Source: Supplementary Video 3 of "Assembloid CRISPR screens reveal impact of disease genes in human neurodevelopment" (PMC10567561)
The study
The authors grow organoids resembling human ventral forebrain (hSO) and cortex (hCO) from induced pluripotent stem cells, fuse them into forebrain assembloids, and test which neurodevelopmental disorder genes affect the generation and migration of interneurons. One gene from their screen encodes an endoplasmic reticulum (ER) protein, so they looked at the ER in migrating cells.

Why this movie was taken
It is part of the basic description of the ER in moving cells; no gene knock-out is stated. The hSO carries SEC61B-mEGFP, which labels the ER (shown in grey); the hCO is unlabelled. One cell moving in a saltatory (jump-like) pattern is followed among other labelled cells. In the matching figure, triangles mark the nucleus and arrows mark ER; the yellow marks here appear to follow this. Confocal, 20x objective; the side of the assembloid is not stated. Methods give about 10 min per frame; the printed clock, read as h:min, runs from 00:00 to 03:40. Scale bar 10 µm.

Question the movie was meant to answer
How do the ER and the nucleus each move, relative to one another, as the cell migrates?

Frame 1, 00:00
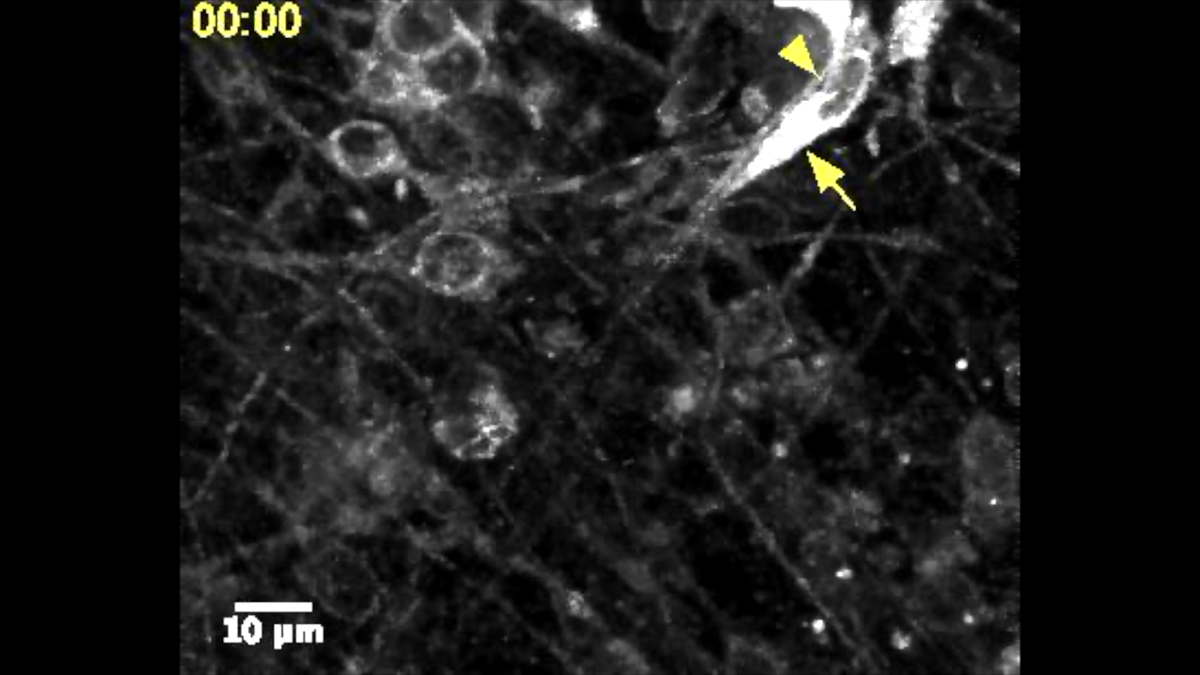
The tracked cell is probably a ventral forebrain-derived interneuron in the polarised, elongated state that precedes a nuclear jump, with most of its ER packed on one side of the nucleus. SEC61B-mEGFP sits in the ER membrane, which is continuous with the outer nuclear membrane, so the nucleus appears as a dark oval with a labelled rim (triangle). Next to it, a dense wedge of ER (arrow) fills the tapering cell body and thins into a process that extends away from the nucleus. The signal there is saturated, so the ER's internal structure is hidden and its true density can't be judged.

In other migrating interneurons, the leading process extends first, then organelles including the centrosome and Golgi advance into a swelling ahead of the nucleus. Microtubule-based pulling and actomyosin contraction then bring the nucleus forward in a jump. If this process is the leading one, the ER is already loaded ahead of the nucleus, but a single frame cannot show direction. The coming frames test whether ER and nucleus move together or in sequence.

Neighbouring labelled cells differ: several are rounder, with ER forming a more even ring around the nucleus, and thin labelled neurites cross the tissue, showing that ER also extends into fine processes.

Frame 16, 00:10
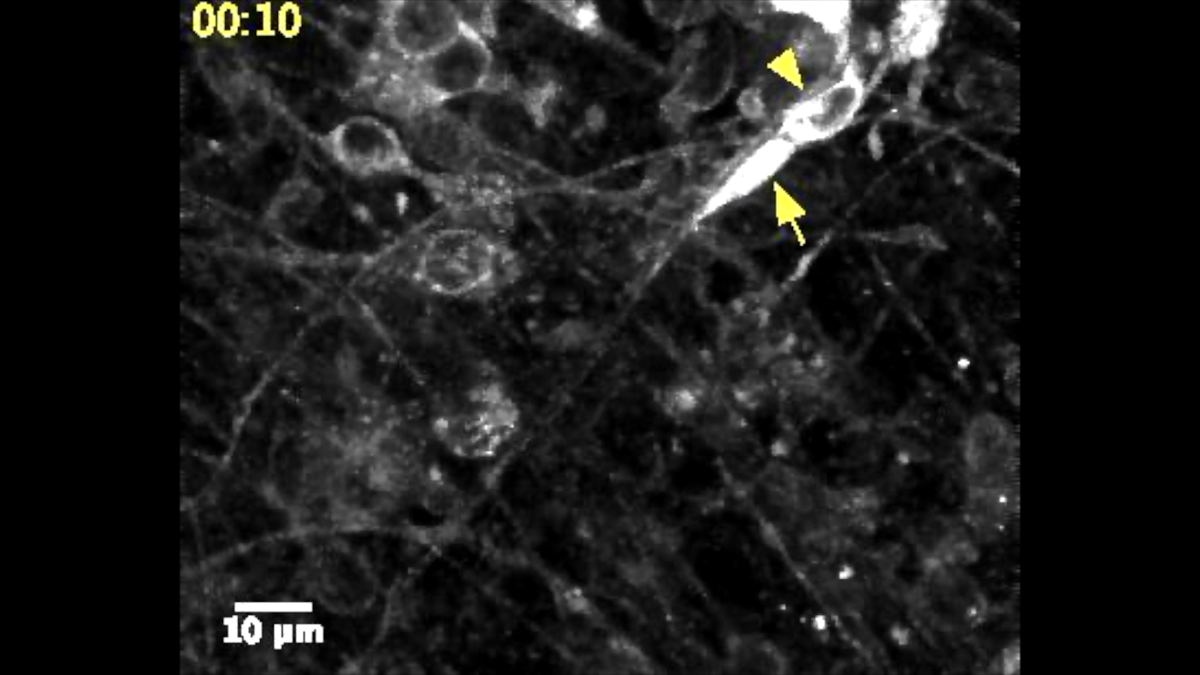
The cell has moved its ER forward ahead of its nucleus, which settles the direction: the process at the wedge's tip is the leading process. In one 10-minute step the dense ER mass advanced roughly 7-8 µm along it, while the nucleus followed by only about 3-4 µm, so the two are now further apart. They are joined by a narrow waist with weaker SEC61B signal, where the wedge previously lay against the nucleus. The ER there is probably stretched rather than severed.

The packed ER now forms a spindle-shaped bulge in front of the nucleus, resembling the swelling that precedes nuclear jumps in other interneurons. Microtubule motors or flow of cytoplasm could carry ER into it; neither is visible here. A small dark gap between bulge and nucleus could be an ER-free organelle or a nuclear lobe. A faint, straight process is now traceable farther ahead, though a slight focus change could have revealed it rather than growth.

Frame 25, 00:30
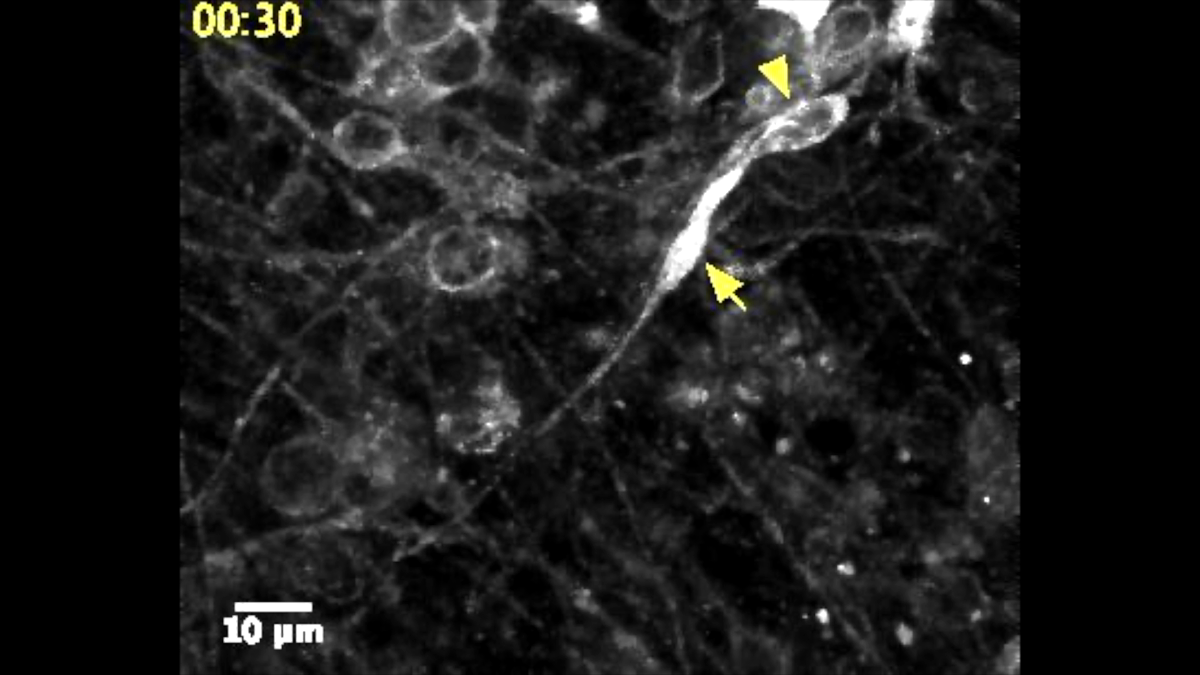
The cell is still in the ER-first phase of its step: the dense ER keeps advancing while the nucleus lags. The ER bulge barely moved until 00:20, then ran roughly 8-10 µm down the leading process by 00:30. The nucleus crept only about 3-4 µm over the whole 20 minutes, while neighbouring cell bodies stayed in place, so this is not tissue drift. The centre-to-centre gap has widened from about 15 to over 20 µm.

A long labelled neck with a dimmer core now joins bulge and nucleus, which supports the earlier idea that the ER stretches rather than severs. The nucleus lies at the rear in a soma that tapers toward this neck, as expected if it is being pulled from the front, though the force itself isn't visible. It is drawn out along the same axis, and a labelled streak indents its front, perhaps a fold in the nuclear envelope or ER lying over it.

ER has also spread forward: the bulge is longer and less saturated, and the leading process ahead is thicker and brighter. That suggests ER moving into an existing process, although a focus change may contribute. No nuclear jump has occurred yet.

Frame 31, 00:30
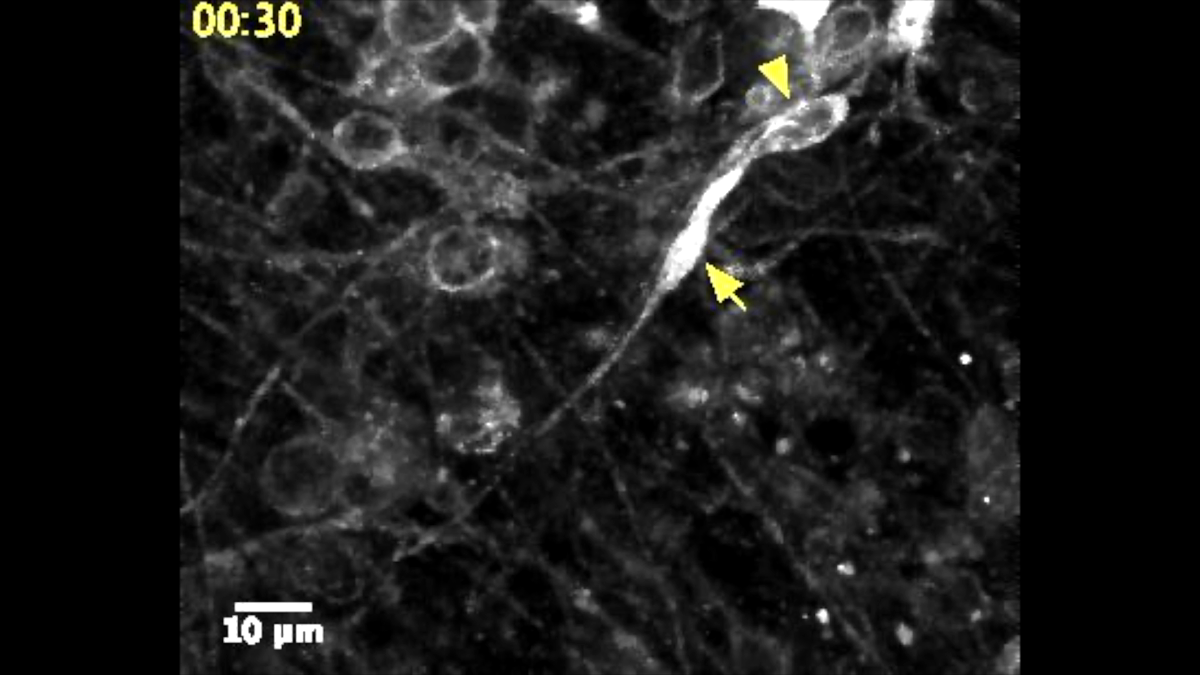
The cell shows no new movement because no biological time has passed: the clock still reads 00:30 and the same time point is being held. This is not a pause in migration and says nothing about how long the nucleus waits before jumping.

The held view does show how the cell divides its ER at this stage. Most of the SEC61B signal is in the bulge ahead of the nucleus, but a labelled rim still encloses the nucleus, including its rear end. The cell has therefore sent forward much of its ER, while the nuclear envelope and probably a thin layer of ER around it stay with the nucleus. Whether the nucleus now closes the gap to the bulge awaits the next time point.

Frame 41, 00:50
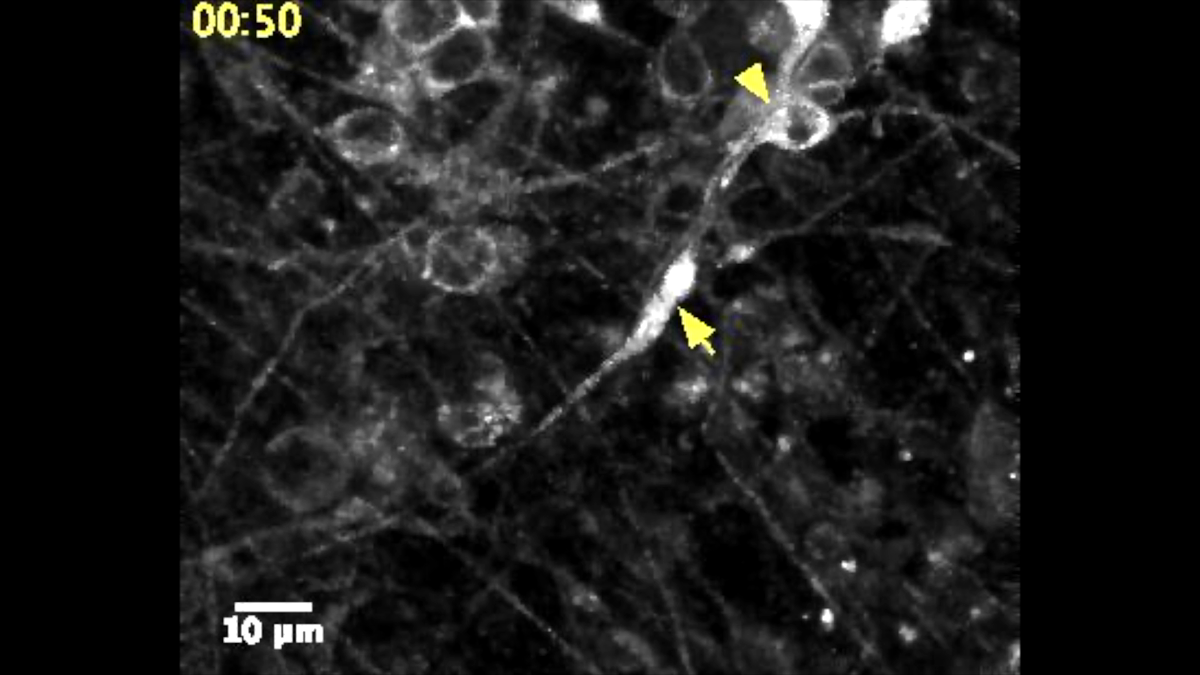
The cell is still moving its ER ahead of its nucleus, and the separation is now greater. At 00:40 the bulge's front hardly advanced, but the ER gathered into a more compact bulge while the neck stayed bright. By 00:50 the bulge had run about 5-6 µm down the leading process, whereas the nucleus's centre shifted only about 1-2 µm, stretching the gap to roughly 28 µm.

The neck has lost most of its SEC61B signal, which suggests its ER drained into the bulge, though focus may contribute. A thin labelled thread remains, so continuity probably persists. Bulge movement has again come in bursts, consistent with intermittent motor-driven transport or contraction.

At 00:40 the nucleus was drawn out to about 11 µm and crossed by a bright band, as a deep envelope fold or a sheet of ER over it would look. By 00:50 it is rounder, the band is gone, and its rear edge has drawn in by about 2-3 µm, with ER collected at its front. Rear contraction or relaxation of nuclear stretch could do this, as could rotation out of plane. It has not yet jumped, so the two movements remain uncoupled.

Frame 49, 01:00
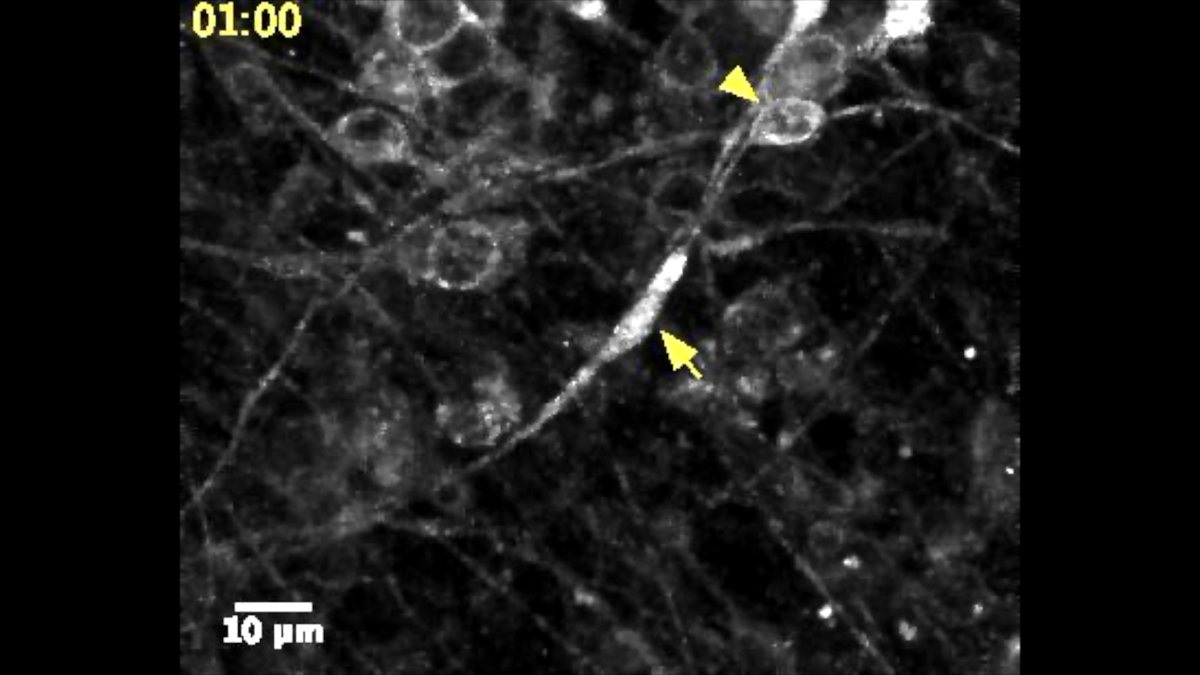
The cell has slowed its ER advance, and the nucleus has begun to creep without jumping. The bulge's rear end hardly moved while its signal spread forward, shifting its centre by only about 2-3 µm. The nucleus moved about 2 µm the same way, so the gap stays near 28-29 µm. This looks like a pause between bursts, with ER redistributing into the leading process, which is thicker and brighter just ahead of the bulge.

The ER that had collected at the nucleus's front is gone, leaving a more even rim; it may have moved into the neck, though neighbouring cells also changed in appearance, so a focus shift contributes. The nucleus looks oval again, which weakens the earlier suggestion of lasting rounding from rear contraction.

The neck now resolves into two fine strands around a dim core, supporting ER continuity. They could be ER along the neck's edges, but one may belong to the bright neighbour whose process appears to run alongside.

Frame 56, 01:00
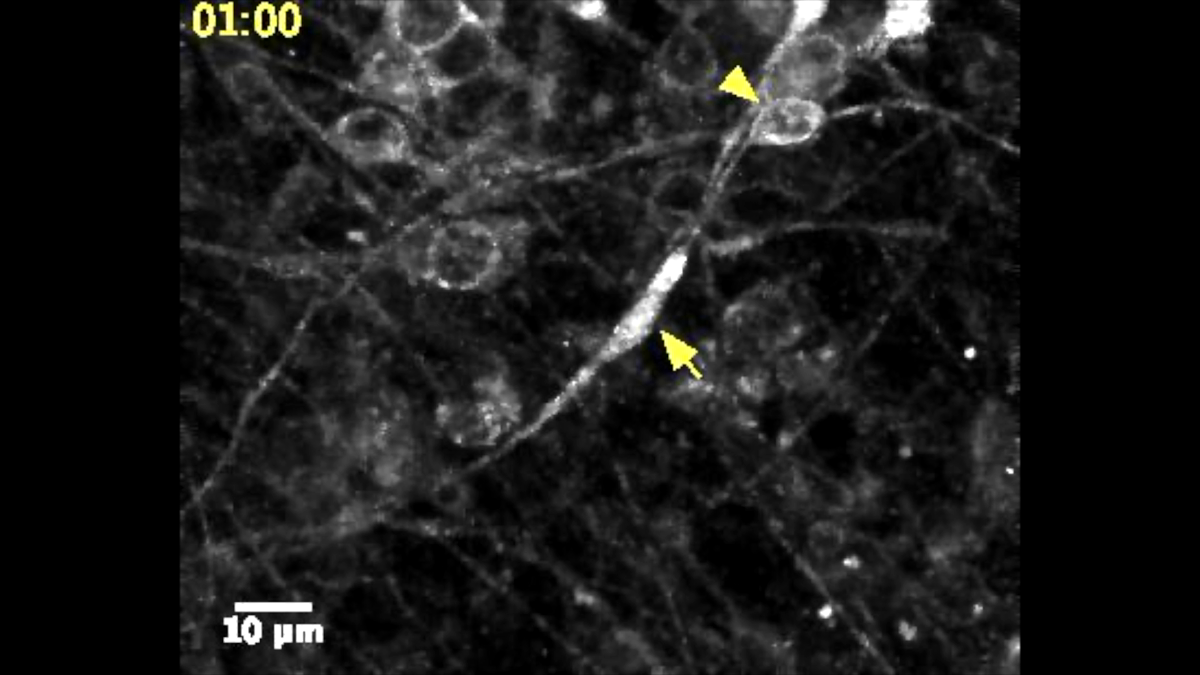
The cell shows no new movement because the clock still reads 01:00 and the same time point is being held, so this doesn't lengthen the pause noted before.

The held view does show the task the nucleus faces. The nucleus is about 9 by 6 µm, while the neck ahead is only about 3 µm wide and the ER bulge about 4-5 µm. To follow its ER, the nucleus will probably have to squeeze, or the neck will have to widen around it. In other migrating neurons, nuclei deform as they are pulled and pushed through tight spaces.

SEC61B signal also extends some 25-30 µm beyond the bulge, so the ER network already occupies much of the path ahead. Bright spots within the nuclear outline could be envelope folds or ER lying above or below the nucleus; this view can't separate them.

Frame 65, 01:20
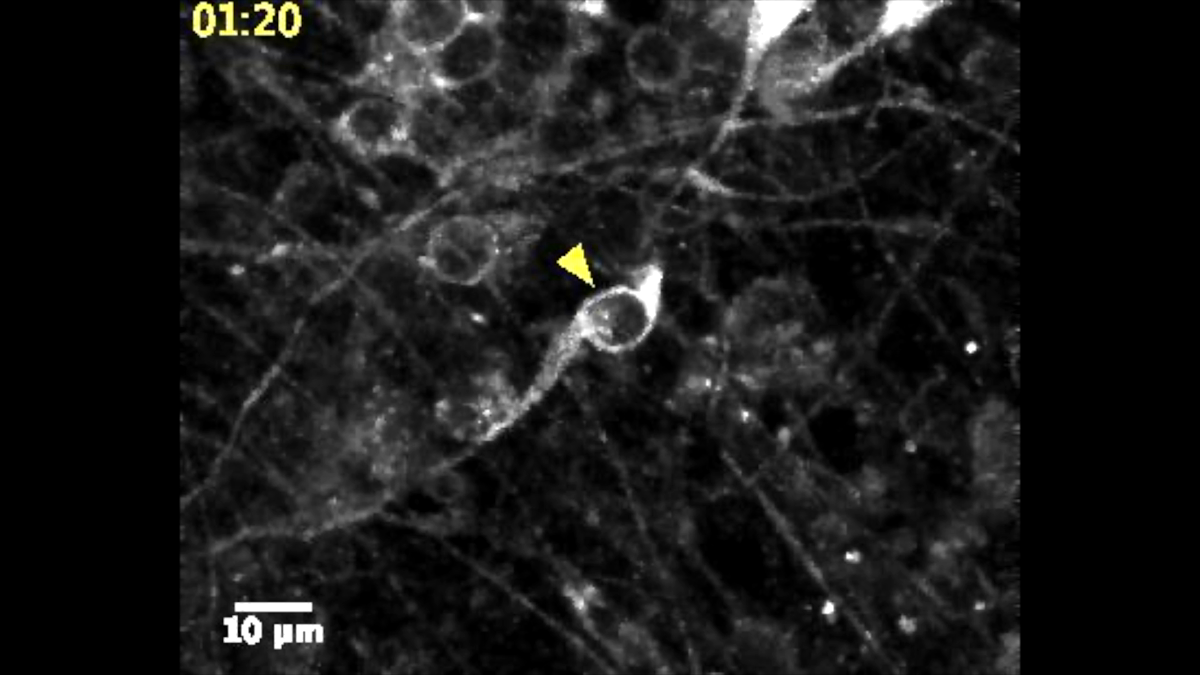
The cell has made its nuclear jump. Between 01:00 and 01:10 its nucleus travelled about 30 µm, landing where the ER bulge had been. The ER thus advanced in bursts over about an hour, then the nucleus closed the gap within one 10-minute interval, averaging at least 3 µm/min. The original nuclear position is empty, so this is most likely the same cell. Passage through the neck fell between frames, so any squeezing went unseen, but the nucleus is now rounder.

At 01:10, dense ER packed the front of the soma against the nucleus. By 01:20 the nucleus had moved only about 3 µm more, while ER spread into a thicker leading process, perhaps reloading for another step. ER also brightened behind the nucleus, possibly from a retracting rear or left-behind ER. Microtubule pulling and rear actomyosin contraction remain plausible drivers.

A process from the bright neighbour still lies along the vacated path, so part of the earlier neck signal was probably that cell's.

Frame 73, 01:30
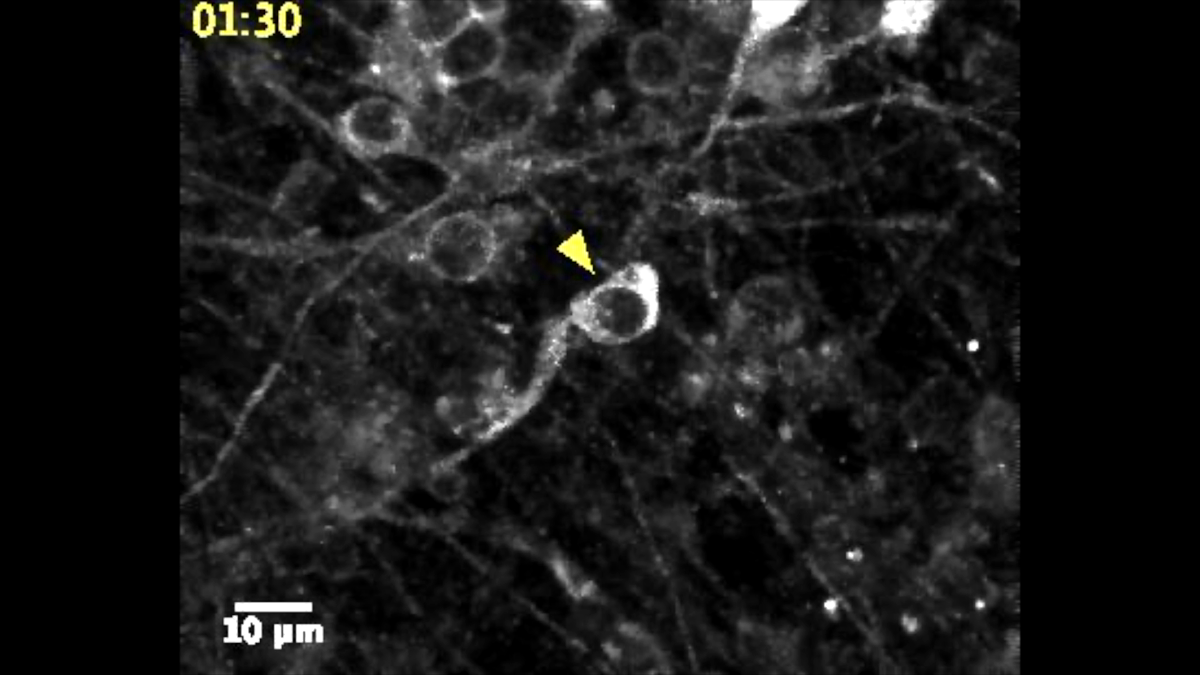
The cell is resting its nucleus after the jump while its ER keeps moving into the leading process. The nucleus's net shift is under about 1 µm, similar to the small shift of the neighbouring round cell, so the fast phase is over.

Behind the nucleus, the pointed, ER-filled tail has become a broad, blunt cap, which favours the earlier idea of a retracting rear over ER left behind in the tissue. Actomyosin contraction probably helps draw in such a tail, but SEC61B cannot show it. Small dark spots within the cap could be organelles or vacuoles that exclude ER.

At the front, the leading process remains attached but joins the soma at a narrower, bent junction. Just beyond that junction, about 9-12 µm ahead of the nucleus, the process is thicker and carries some 20-30% more SEC61B signal than at 01:20, while the soma's front has dimmed slightly. The ER reloading suggested at 01:20 has therefore probably continued, and this modest swelling may be the start of a second ER-first step. A focus change could contribute, since background neurites also changed.

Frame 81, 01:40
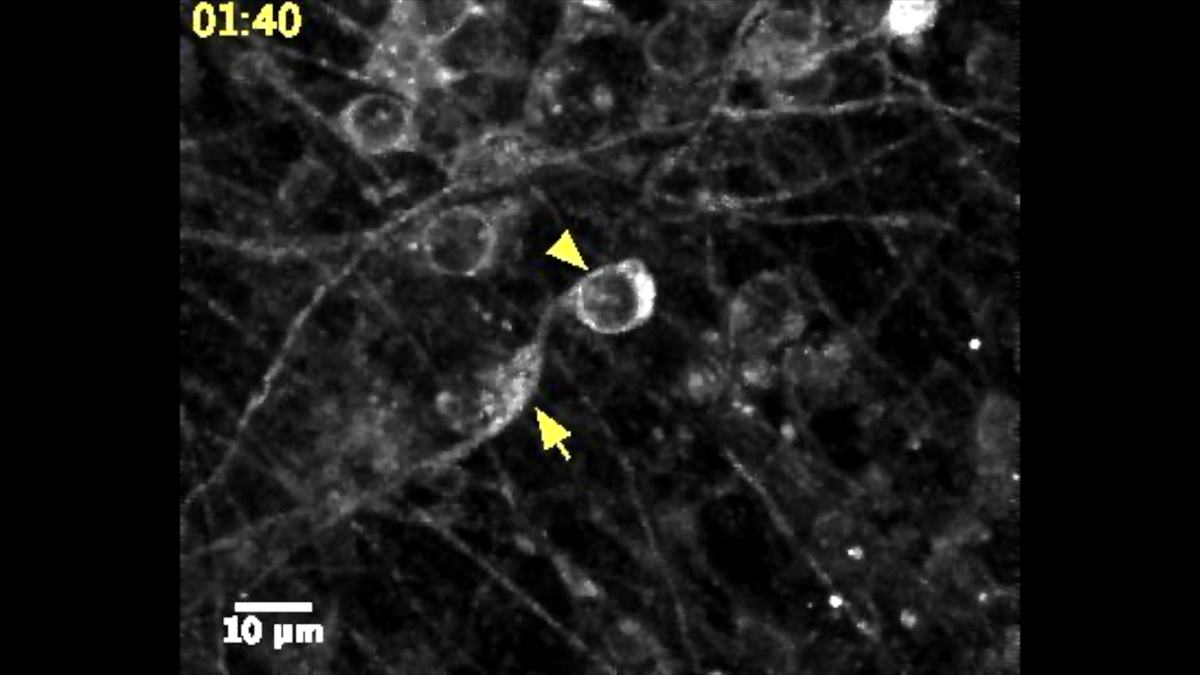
The cell is now clearly in a second ER-first step while its nucleus stays put. In one 10-minute interval, ER gathered into a swelling about 17 µm ahead of the nucleus (arrow), and the stretch between them thinned to a narrow, weakly labelled neck. The nucleus moved only about 1-2 µm relative to the neighbouring round cell, and not forward. The ER therefore shifts again without the nucleus, repeating the order seen before the first jump.

SEC61B signal has dropped at the front of the soma and in the proximal process, and the rear cap is slimmer, so the swelling was probably filled by ER drawn forward. Microtubule motors or cytoplasmic flow could do this. The neck remains faintly labelled, suggesting the ER is still continuous, although a focus shift has altered the background too.

The swelling lies against a round cell with mottled ER that has sat in the same place since the start of the movie, so the mottled signal beside the process is that neighbour's and not part of the swelling.

